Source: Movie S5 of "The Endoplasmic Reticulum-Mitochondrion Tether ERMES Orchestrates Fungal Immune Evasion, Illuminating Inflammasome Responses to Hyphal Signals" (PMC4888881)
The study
The authors infect cultured macrophages with the yeast Candida albicans and film them to follow inflammasome activation and cell death in parallel. They compare a conditional mutant of MMM1, a subunit of the ER-mitochondrion tether ERMES, with a complemented control strain, with or without the NLRP3 inhibitor MCC950.

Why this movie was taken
It is the mmm1 mutant infection with the inactive compound MCC6642 (10 µM), at 3 Candida per macrophage, with methionine and cysteine in the medium to keep MMM1 repressed. Immortalized macrophages express the inflammasome subunit ASC-Cerulean (cyan): spread through the cytoplasm by default, concentrated in a single bright speck when the inflammasome activates. DRAQ7 (red) does not cross intact membranes and stains the DNA of dead macrophages. No fungal marker is described. Single panel; z-stacks (8.5 µm steps, 42.5 µm total) were taken in time lapse. The printed clock runs from 1.00 to 24.00 over 24 frames, apparently hours. No scale bar.

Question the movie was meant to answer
Do macrophages infected with the mmm1 mutant form ASC specks and die, and if so when and how many?

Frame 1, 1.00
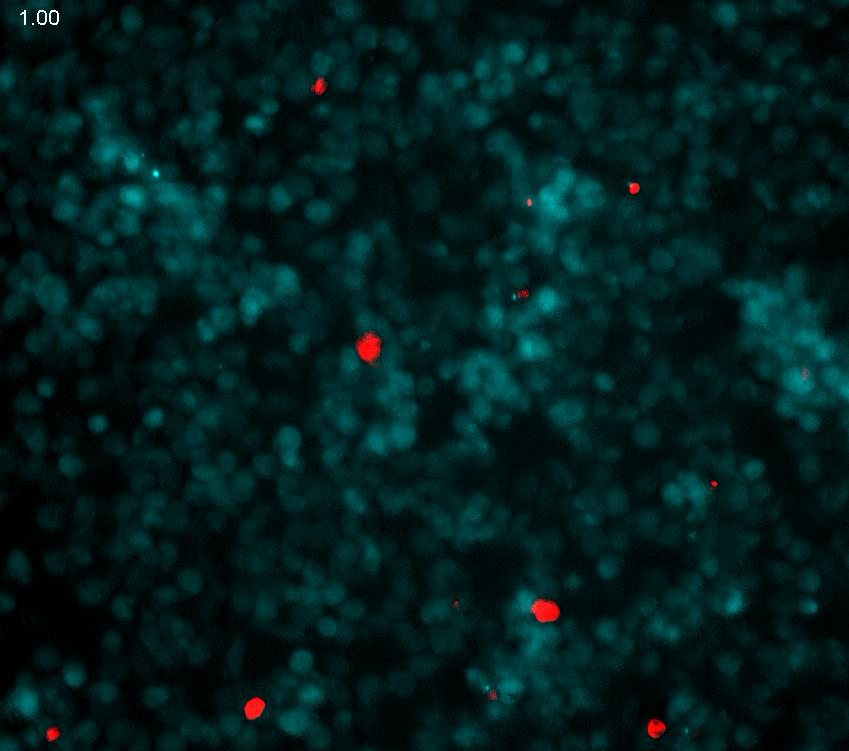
These macrophages are resting at the start of an infection: their inflammasome machinery is in place but almost entirely unassembled. ASC-Cerulean fills several hundred rounded cells diffusely, as expected of soluble adaptor; brighter patches are probably crowded or overlapping cells, since the stack is thick.

In macrophages generally, NLRP3 senses disturbances such as potassium loss or membrane damage and nucleates ASC, which collapses within minutes into one speck per cell. The speck activates caspase-1, which matures IL-1β and cleaves gasdermin D, opening membrane pores that lead to pyroptosis. *Candida* can trigger this pathway, but can also kill macrophages later without it, by hyphal growth and nutrient depletion. MCC6642 is inactive, so NLRP3 should be free to respond. The test is whether fungi lacking Mmm1, and hence a working ER-mitochondrion tether, still provoke specks and death.

At this point one macrophage region in a dense cluster holds a clear, compact ASC speck, with a few fainter candidate points elsewhere. DRAQ7 marks only about seven sizeable dead nuclei plus small fragments, with no speck evident beside most of them. These few deaths probably reflect background loss from culture and handling. The unlabelled fungi cannot be seen, so infection of individual cells cannot be judged.

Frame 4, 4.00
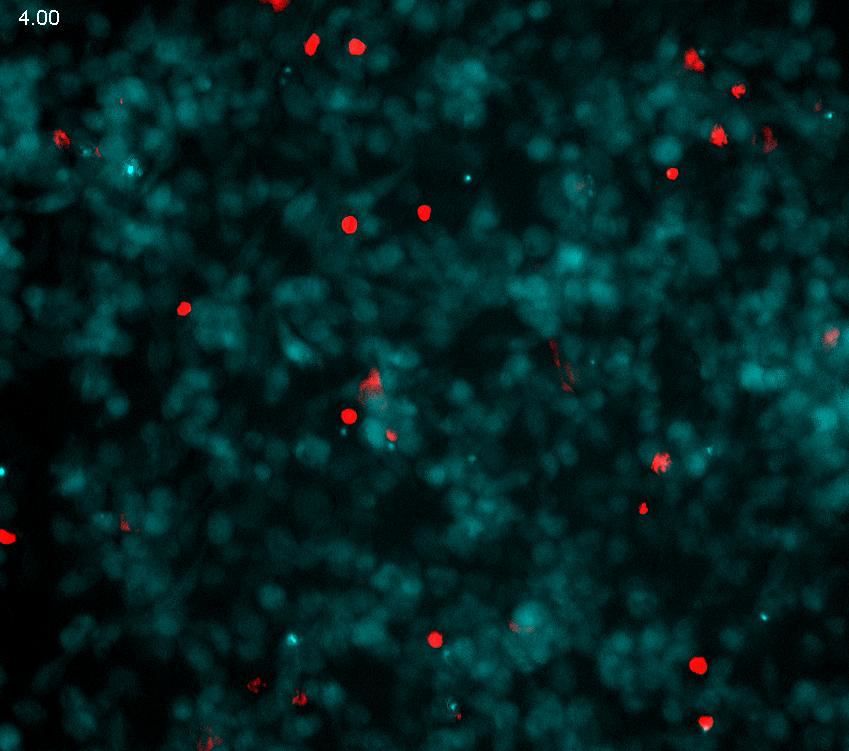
A minority of macrophages are now assembling inflammasomes and losing membrane integrity, while most keep ASC diffuse and exclude DRAQ7. Compact ASC specks rise from one clear example to roughly eight, plus fainter points. DRAQ7-positive nuclei or remnants climb to about 20 to 25 by 3.00 and then hold, so this is a brief early rise in death rather than a steadily growing one. It could reflect infection, continuing loss of cells damaged in handling, or both; the count alone cannot separate them.

Some specks sit directly against DRAQ7-stained nuclei, including one pair in the central cluster visible at both 3.00 and 4.00. That fits pyroptosis, in which gasdermin pores let the dye in while the ASC polymer persists, but hourly sampling cannot show which came first. Another speck stands in a gap with almost no diffuse ASC around it, probably because its cell has condensed or lost its soluble pool. Many dead nuclei have no visible speck; theirs may lie out of focus or have dispersed, or these cells died another way. Fungal involvement is still inferred, and without the control strain the role of Mmm1 cannot be judged.

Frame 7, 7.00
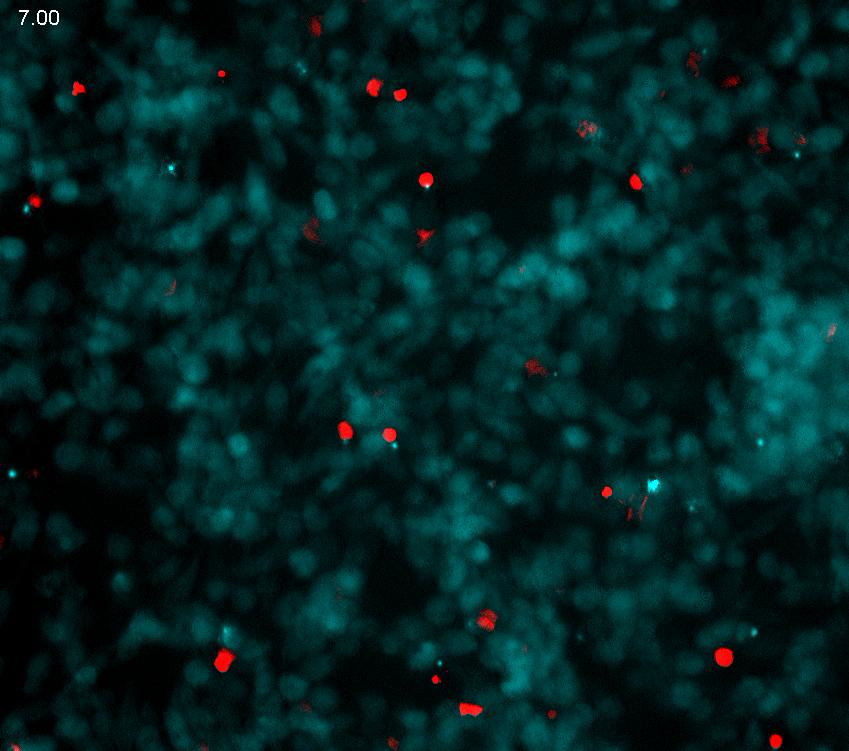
The macrophages keep dying a few at a time, and one cell now suggests the order of events. The speck that stood alone in the upper central gap at 4.00 had a DRAQ7-positive nucleus beside it by 5.00, and the pair stayed together to 7.00. Its ASC therefore probably assembled before its membrane failed, as in pyroptosis. This also suggests that the cell had not yet lost membrane integrity at 4.00. Specks number roughly ten, partly because old ones persist: the central pair endures too, as expected of a stable polymer.

DRAQ7-positive objects stay near 25, but death has not stopped. Compact nuclei turn ragged and fade within hours, including two just below that gap, so new deaths offset lost remnants and snapshots undercount total death. Neighbours may be engulfing the corpses, or the DNA may be breaking up.

A large, irregular ASC aggregate appears by 7.00 beside DRAQ7 streaks; whether it is a fresh speck or engulfed material is unclear. Survivors, still most cells, crowd more densely on one flank, perhaps around unseen fungi.

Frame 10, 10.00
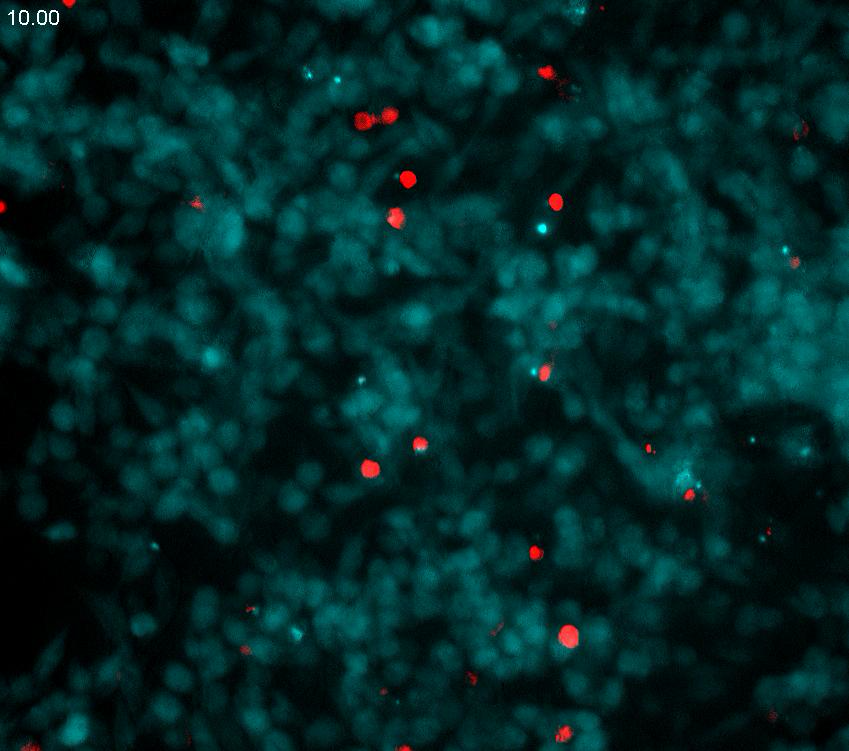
Macrophages continue to activate inflammasomes singly rather than in a wave, and more cells now show ASC assembling before the membrane fails. Just below the long-lived dead cell in the central gap, a bright ASC spot present at 9.00 is overlain by a DRAQ7-positive nucleus at 10.00. Beside the dense flank, a lone speck likewise gains a weakly stained nucleus. This order fits pyroptosis, though cell movement makes hourly pairing tentative.

Not every speck brings immediate permeability: the brightest one, at the gap's edge, appears by 8.00 and has no DRAQ7 touching it at 9.00. The dead nucleus near it at 10.00 may have drifted over. The cell may be delaying lysis, or its polymer may already be free.

The large aggregate loosens into granular signal at the end of a long, tapered macrophage, among DRAQ7 fragments, which favours engulfed debris over a fresh speck. About a dozen specks are visible, and compact dead nuclei do not accumulate noticeably; most macrophages still hold diffuse ASC.

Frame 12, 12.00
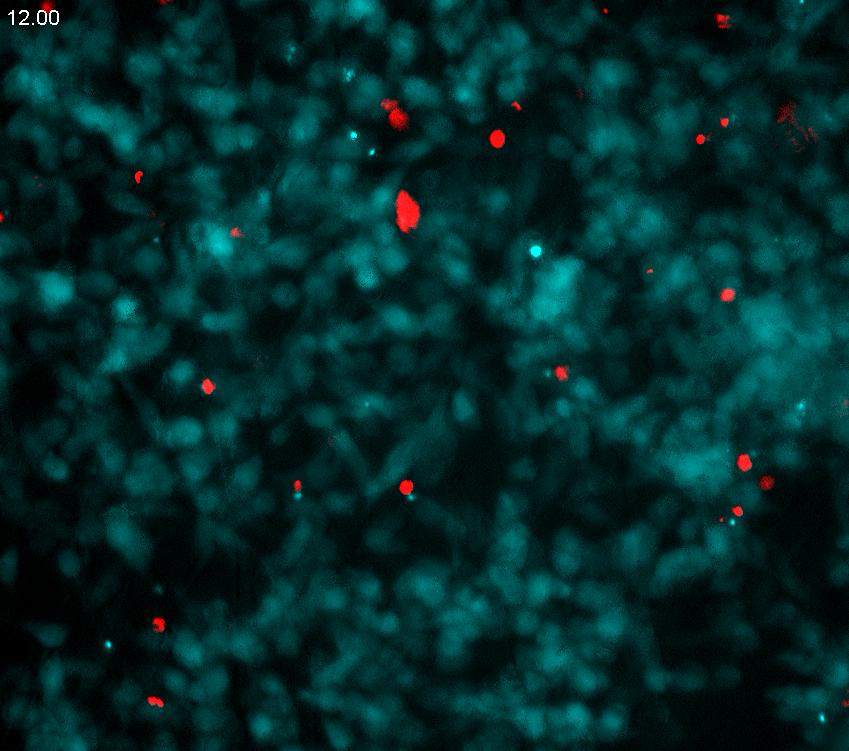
The macrophages are still activating and dying one at a time, and their dead neighbours disappear fast enough that the standing count stays near two dozen. The brightest ASC speck, at the gap's edge, now argues against immediate lysis: the DRAQ7-positive nucleus near it at 10.00 has moved away, so it was probably another cell's. That speck has lasted at least four hours unpaired, in a cell that stays intact, in one whose DNA is already lost, or as free or engulfed polymer.

Beside the dense flank, the weakly stained nucleus that joined a speck brightens by 11.00, as expected if its membrane leaks further; its speck is no longer evident by 12.00. The central pair persists. Two compact specks near the upper dead cells, clear from 11.00, have no touching DRAQ7.

Two corpses in the central gap come together into one elongated DRAQ7-positive mass, perhaps gathered by a phagocyte, and a large dead nucleus lower down vanishes within an hour. Most macrophages keep diffuse ASC.

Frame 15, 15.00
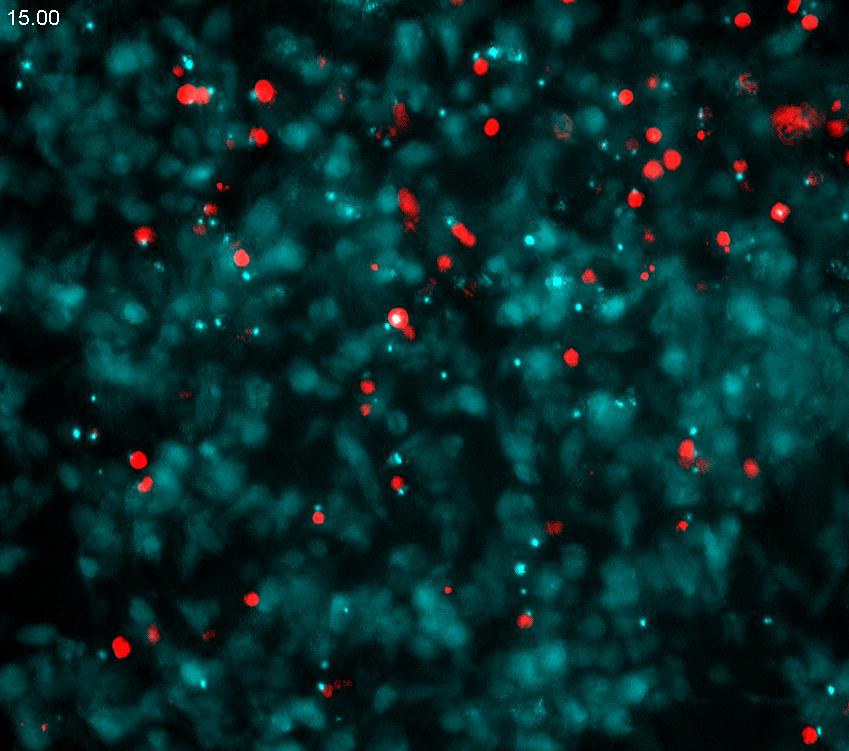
The macrophages have left their slow trickle of activation for a rapid rise in inflammasome assembly and death. New deaths appear by 13.00, mostly in the upper half, then ASC specks more than double by 14.00 and spread across the field. By 15.00 specks have risen about fivefold since 12.00, to roughly 100 with fainter ones included, while DRAQ7-positive nuclei have about tripled, to roughly 60. Assembly therefore leads membrane failure across the population.

Individual cells show the same order. Two cells near the dense flank each hold a compact speck without DRAQ7 at 14.00, and by 15.00 have a stained nucleus beside or around it. Their membranes therefore probably failed within about an hour of ASC assembly, as in pyroptosis. The brightest, older speck remains unpaired, so it is an exception.

The macrophages also slow down as the wave begins: from 13.00 to 15.00 cells with diffuse ASC hold their positions from hour to hour far more than before. Several corpses persist too, so death now outpaces loss of remnants. Together with the near-synchrony this suggests a shared stress crossing a threshold, perhaps energy shortage or trapping by fungal growth, though the fungi are unseen. NLRP3's role needs the MCC950 comparison. Many macrophages still keep diffuse ASC.

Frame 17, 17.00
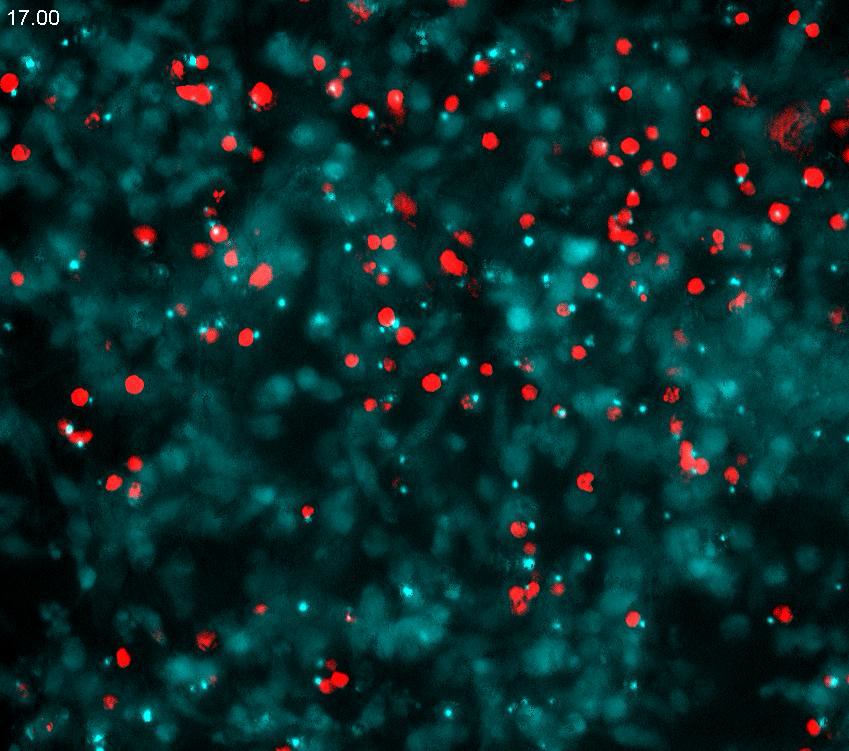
The macrophages that assembled ASC in the surge are now losing membrane integrity in large numbers. DRAQ7-positive nuclei climb through 16.00 and 17.00 to somewhat over 100, about double the count at 15.00, while specks increase by only about half. About half of the compact nuclei newly stained at 17.00 appear where a speck already stood at 16.00, several times more than chance overlap would give, so speck-then-lysis is a common route here.

The cells do not keep one fixed delay. In the crowded region beside the central gap, a speck alone at 15.00 has a faint DRAQ7 nucleus by 16.00 that is brighter at 17.00, whereas one slightly farther down stays unpaired through 16.00 and gains its nucleus only at 17.00. Lysis thus follows ASC assembly by up to about one to two hours, perhaps because gasdermin pores accumulate, or are repaired, at different rates. The oldest bright speck has a dead nucleus nearby, but not touching it.

Diffuse ASC does not fall overall, even though many cells have fired. Cell bodies only stand out slightly less from their surroundings in the upper half, where most deaths are, as expected if the activated and ruptured cells are a minority. Many survivors remain, especially along the dense flank. The other half of the new dead nuclei lack an earlier speck, so speck-independent killing remains possible.

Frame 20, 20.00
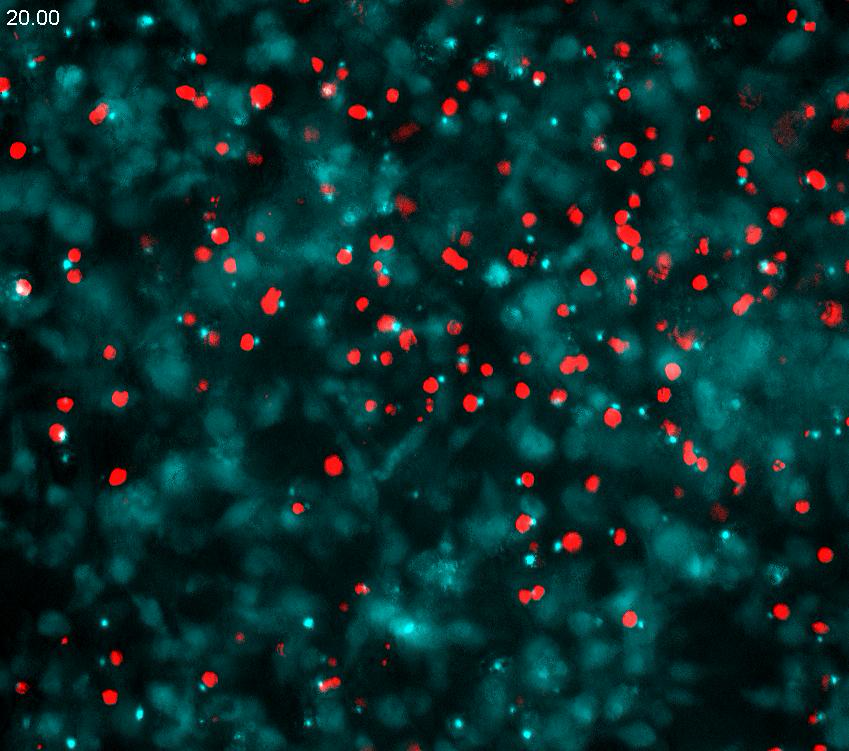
The macrophages are moving past the peak of their death wave: new cells still lyse, but additions shrink each hour. DRAQ7-positive nuclei rise only by about a fifth from 17.00, to roughly 140 with remnants, while standing ASC specks fall slightly. The most responsive cells have probably already fired.

The route to death also appears to shift. At 18.00 most newly stained compact nuclei lie where a speck already stood; by 20.00 the few new ones do not. Late deaths may therefore bypass ASC assembly, though the numbers are small and a speck could form and vanish between frames.

Near the far-left edge, a speck with only a trace of DRAQ7 at 17.00 is flanked by two stained nuclei at 18.00, and the trio persists; one speck probably belongs to only one of them. A lone speck in the lower left stays unpaired for all three hours, so assembly does not always bring prompt permeability. Another speck gains a partner when an older corpse drifts toward it, showing that adjacency alone can mislead.

Two neighbouring corpses show clearance: one keeps its nucleus and speck, while the other's DNA disappears, leaving granular ASC, so the polymer can outlast DNA. Many macrophages retain diffuse ASC, especially on the dense flank.

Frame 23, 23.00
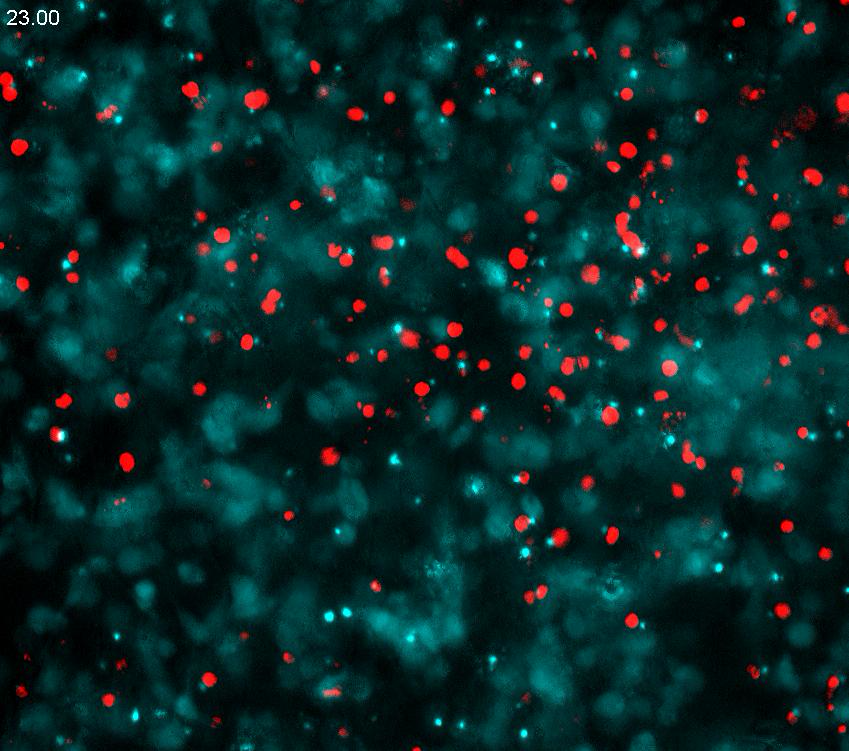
The macrophages have reached a plateau: new inflammasomes and deaths still occur, but loss of older remains roughly balances them, so DRAQ7-positive nuclei, remnants included, stay at about 140. Standing ASC specks settle at about three-quarters of their number at 17.00, so old ones are being lost or leaving focus at least as fast as new ones form.

The central gap adds a fresh ASC speck at 21.00, initially with some haze around it. It becomes more compact by 23.00 yet gains no DRAQ7 nucleus, so this cell is assembling ASC without prompt lysis, unless its DNA is already lost. The lone lower-left speck also remains unpaired, and a second appears beside it at 23.00. A neighbour may have activated independently or after taking up released ASC, which in other work can seed new polymer in the recipient cell (PMC9174887), but drift is possible.

The few compact nuclei newly stained from 21.00 to 23.00, including a large one in the upper right at 22.00, arise where no speck stood the hour before. That strengthens the case for speck-independent death late on. Meanwhile an upper-left corpse's DNA becomes ragged while its speck persists, again showing the polymer's durability. Many macrophages, especially on the dense flank, keep diffuse ASC and exclude DRAQ7, so the response is extensive but incomplete.

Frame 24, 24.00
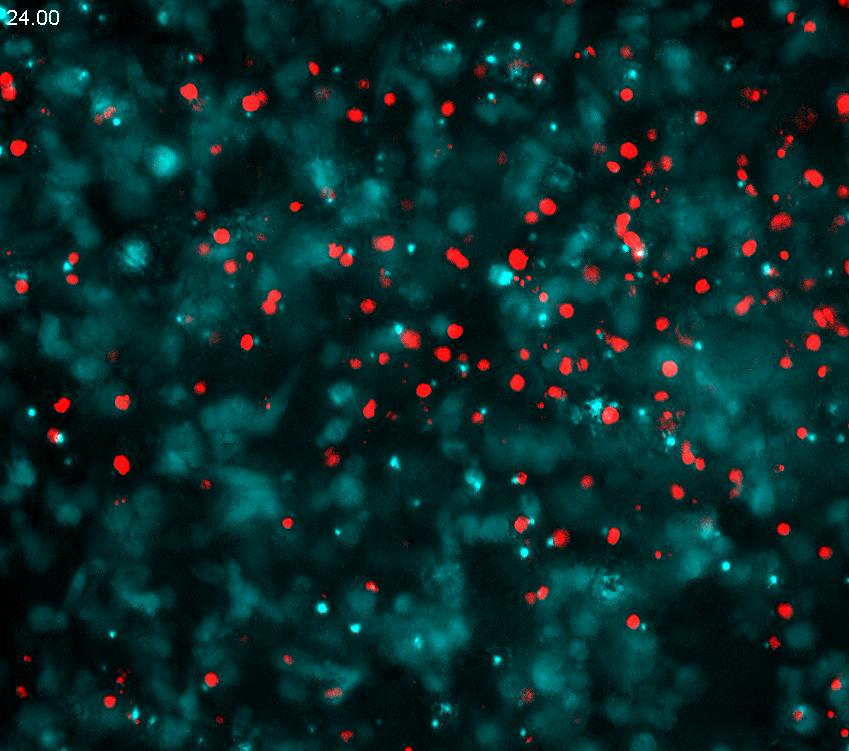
The macrophages end the movie on the same plateau: DRAQ7-positive nuclei, remnants included, remain at about 140, and clearance continues. A large dead nucleus in the upper right shrinks and fades, and another below the central gap turns ragged. Granular ASC now surrounds a corpse beside the dense flank that had little there an hour ago; a phagocyte may have reached it, or a late cell may be aggregating its ASC.

The two lower-left specks move apart, roughly doubling their separation, so they behave as independent polymers, probably in or carried by different cells. Neither has a substantial stained nucleus. The speck from 21.00 also stays unpaired after three hours.

Many survivors keep diffuse ASC and exclude DRAQ7. Some still change shape within the hour and are probably motile, but the population as a whole shifts far less from hour to hour than it did before the wave. Overall, macrophages given the *mmm1* mutant form specks and die, mostly after about 13 hours. Whether losing Mmm1 weakens, delays or spares this response, and how much depends on NLRP3, requires the control and MCC950 movies.

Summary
Macrophages keep ASC soluble until a sensor such as NLRP3 nucleates it into one speck. In other work, this activates caspase-1 and gasdermin D, whose pores lead to lysis; here DRAQ7 entry reports the lost membrane integrity. At 1.00 nearly all cells held diffuse ASC, with one clear speck and about seven sizeable dead nuclei. From 4.00 to 12.00, cells activated and died singly; roughly ten to twenty specks and two dozen dead nuclei stood at any time because corpses were also lost. New deaths appeared by 13.00, specks multiplied at 14.00, and dead nuclei passed 100 by 17.00; the macrophages also moved much less from 13.00. In many cells, specks preceded DRAQ7 entry by up to one to two hours, consistent with pyroptosis. From 20.00 to 24.00 dead nuclei stood at about 140, remnants included, as clearance offset late deaths, few of which followed a visible speck. Diffuse ASC did not fall overall, and many macrophages survived. The wave probably reflects a shared stress, perhaps fungal growth; the fungi are unseen.

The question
Yes: macrophages given the *mmm1* mutant form specks and die. A few do so from the first hours, but most after about 13 hours. Frames 12.00 to 15.00 show the onset, 14.00 to 17.00 the speck-then-lysis order, and 20.00 to 24.00 the plateau. Standing dead nuclei rise from about seven to about 140. Specks rise from one clear example to roughly 150 at 17.00 to 19.00, faint ones included, then fall to about 120. Numbers are partial: clearance hides deaths, some may lie out of focus, and neither total nor infected cells can be counted reliably.

The companion movies, one field each, add the comparison. With the control strain, specks are already rising in the first four hours, over 100 nuclei are dead by 8.00 and about 350 at the end, when almost no diffuse ASC remains. Losing Mmm1 thus goes with a later, less complete killing, not with an absence of specks. With MCC950, *mmm1* specks peak at under a third of the number here and the death wave starts a few hours later, yet about 110 nuclei are still dead at 24.00. The sparse early deaths are similar with MCC950. NLRP3 therefore drives most specks and hastens the wave, but much death does not need it. With the control strain MCC950 nearly abolishes specks while late death stays massive.

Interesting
First, a long trickle gives way to a near-synchronous wave just as macrophage movement drops. A shared threshold, such as trapping by hyphae or glucose loss, could explain both. In other work, *Candida* starving macrophages of glucose activates NLRP3 once fungal load is high (PMC7433900). I am confident of the timing, not the cause. Labelling the fungi, measuring glucose and refeeding would test this.

Second, specks and death are only partly coupled. About half of the nuclei newly stained at 17.00 followed a speck, but almost none from 20.00. Conversely, some specks, such as the lower-left ones, stay without a touching DRAQ7 nucleus for hours; they may mark cells resisting lysis, corpses without DNA, or free or engulfed polymers. The late numbers are small. A membrane marker, a caspase-1 reporter and imaging every few minutes would separate these.

Third, dead nuclei fragment or fade while ASC persists, and granular ASC surrounds some corpses late on. Surviving macrophages may engulf them, perhaps spreading ASC between cells. DNA loss is clear; engulfment and transfer are tentative. Mixing reporter and differently labelled reporter-free macrophages, with or without phagocytosis blockers, would test both.

